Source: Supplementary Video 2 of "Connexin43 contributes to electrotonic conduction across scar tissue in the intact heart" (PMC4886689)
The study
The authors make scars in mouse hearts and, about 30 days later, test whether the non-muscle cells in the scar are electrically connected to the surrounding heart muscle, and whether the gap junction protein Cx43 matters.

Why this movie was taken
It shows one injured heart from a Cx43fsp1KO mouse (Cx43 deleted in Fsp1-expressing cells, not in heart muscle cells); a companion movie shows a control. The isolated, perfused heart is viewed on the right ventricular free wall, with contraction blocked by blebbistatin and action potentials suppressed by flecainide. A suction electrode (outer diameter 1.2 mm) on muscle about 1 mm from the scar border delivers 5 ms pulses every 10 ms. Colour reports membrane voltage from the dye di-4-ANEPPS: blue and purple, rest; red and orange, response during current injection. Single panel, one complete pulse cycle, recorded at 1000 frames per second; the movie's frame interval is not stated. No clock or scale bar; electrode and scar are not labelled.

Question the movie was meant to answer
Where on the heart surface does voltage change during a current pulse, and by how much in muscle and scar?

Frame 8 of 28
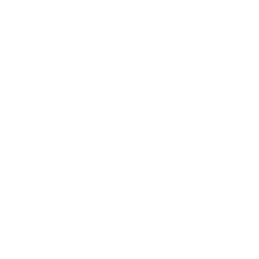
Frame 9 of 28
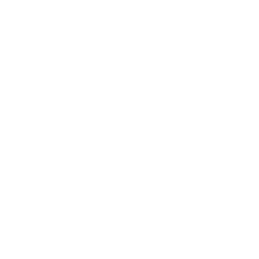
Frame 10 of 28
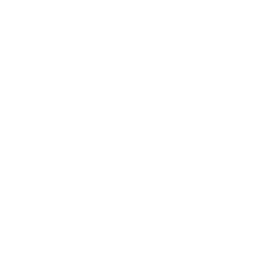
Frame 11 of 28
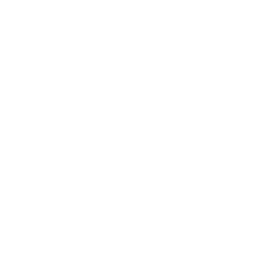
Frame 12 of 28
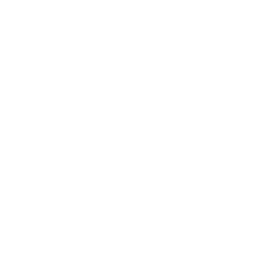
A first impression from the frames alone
The cores and the adjacent crescent take opposite signs at the turn of the pulse, then exchange them. Seen: in frames 8 and 17 both cores read past rest while the crescent still holds charge. In frame 9 the cores are charging and the crescent dips past rest. Only the core of the larger patch reverses; its far end does not. Freely coupled neighbours should not hold a steep opposite-sign boundary for long. Inference: the simplest cause is a lag between sites combined with a map zero taken while the cores still carried charge and the crescent was nearly empty. My notes record a flat map in frames 18 and 28, which supports this. Reverse current from the electrode and true opposite (virtual electrode) polarisation remain possible. The interest is that the reversal either measures a local charging delay or reveals opposite polarisation that would distort any map of coupling near the electrode.

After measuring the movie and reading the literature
Tissue at the electrode answers current pulses late
In the two hearts examined, patches near the stimulating electrode seem to swap above and below rest because the map's zero sits inside the pulse cycle, but a zone beside or under the electrode really does respond about 2 to 3 ms later than the strongest muscle response; why is untested.

What cannot be tested comes first. Neither movie shows the heart before the pulses, after a single pulse, or with reversed current, so true rest and the cause of what follows stay open.

When current is pulsed every 10 ms, tissue near the electrode need not return to rest, and what is coloured 'rest' depends on the moment taken as zero. The observation itself is real. In this movie both cores lie below the flat map and the crescent above it in 3 of 3 frames before the zero, and the signs are exchanged in 2 of 2 frames after it. The far end of the large patch never reverses. One correction: the movie lacks the flat frame between 8 and 9.

Averaged cycles show the reason. The core reaches its trough at phase 7 and the crescent at phase 9; the flat frame is phase 8. The crescent lags the core by 2.1 ms, outer muscle by 0.8 ms. Any other common zero in the cycle also yields opposite signs. Giving each pixel a delayed copy of the core, with the movie's own zero, predicts 99-100% of clear signs. Those lags come from the same cycle, so this shows that a lag suffices, not what causes it. The crescent resembles a smoothed, same-polarity copy of the core.

The control heart, the one other testable movie, repeats the first half in 3 of 3 frames, more strongly. The second half appears only in the middle of the late zone, not in its average. The lag there reaches 3.3 ms, too long for one simple charging stage, and a delay predicts signs less well (91-97%). At the middle the signal falls as the core starts to rise. This hints at opposite polarisation under the electrode, but step changes over the whole zone are uncorrelated with the core's rather than opposite.

The control's late zone lies mostly within the drawn electrode disc. The mutant's crescent may sit on the rim or just outside; small shifts of the disc decide it.

The paper maps peak amplitude with the electrode blacked out and plots traces elsewhere. I found no mention of the lag or the zero. Its scar conclusion is not tested here. Opposite-sign regions round a stimulating electrode are well known; the nearest paper opened maps them in stomach. What is new is a local lag in two hearts, one per genotype, which says nothing about Cx43.

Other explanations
1. Noise, compression or repeated-frame artefact: rejected (<2%). Signs repeat in 3/3 and 2/2 frames at 6-16 pixel SD or more; remote tissue is flat.

2. Reverse current or true undershoot of the cores: not needed (about 5%), but not excludable without pre-train frames.

3. Opposite (virtual electrode) polarisation: about 15% as a major contributor in the mutant, about 40% in the control. For: patches on opposite sides of the electrode; in the control lumen the signal falls 0.24 in the step when the core starts to rise and climbs 0.18 as the core falls, and low-pass minus an instantaneous inverted part fits best at all four sites (R2 0.977-0.990). Against: in the mutant the inverted part adds nothing; in the control, step-by-step changes averaged over the late zone are uncorrelated with the core's (-0.06), not opposite (mutant +0.39); delay-type fits reach 0.97-0.98 though with implausible gains.

4. Optical effect of the glass electrode: about 30% as a contributor. For: in the control the late zone lies in the disc (55-100% over seven placements); reflections near it in Fig 3D. Against: static refraction or scatter cannot create a later peak without a late or inverted source; in the mutant the placement is uncertain.

5. Cx43 effect: untestable, one heart per genotype; the longer lag is in the control.

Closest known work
Nearest opened: PMC13145316 (opened in part). Optical maps of unipolar pacing in pig stomach show a central lobe and two flanking lobes of opposite polarity that reverse with pulse polarity, and state that such patterns were predicted and confirmed in heart. Same: opposite-sign neighbours round a current electrode. Differs: stomach, separate 100 ms pulses, both polarities.

PMC4461281 (opened in part): bidomain simulation of adjacent depolarised and hyperpolarised regions at a unipolar cardiac electrode. Differs: a model; no pulse-train zero.

PMC7018966 (opened in part): same method, 100 ms pulses every 200 ms; passages read give amplitude and spatial decay, not timing.

Not opened: PMC1236459 and PMC1282141 (not in the open collection; known only from PMC4461281's reference list); PMC4164003 (abstract snippet).

Left as new: only the measured local lag (2.1 ms and 3.3 ms, one heart each) and the demonstration that the movie's zero makes it look like a polarity swap.

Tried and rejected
- Noise and repeated frames: rejected, apart from the missing frame between 8 and 9.
- Pure inverted copy: R2 0.12 mutant, 0.21 control.
- A common zero that removes the opposite signs: none of ten does. Zeroing each site at its own minimum removes them by definition and is not evidence.
- My first claim that the mutant crescent follows the electrode rim: narrowed, because disc placement decides it (0-77% inside).
- Full exchange in the control: narrowed; zone average shows only the first half.
- Inverted step changes across the whole control late zone: not found (r = -0.06).
- Higher-harmonic delays: inconsistent, weak second harmonic; not used.
- Literature on phase lag near a cardiac electrode: nothing closer.

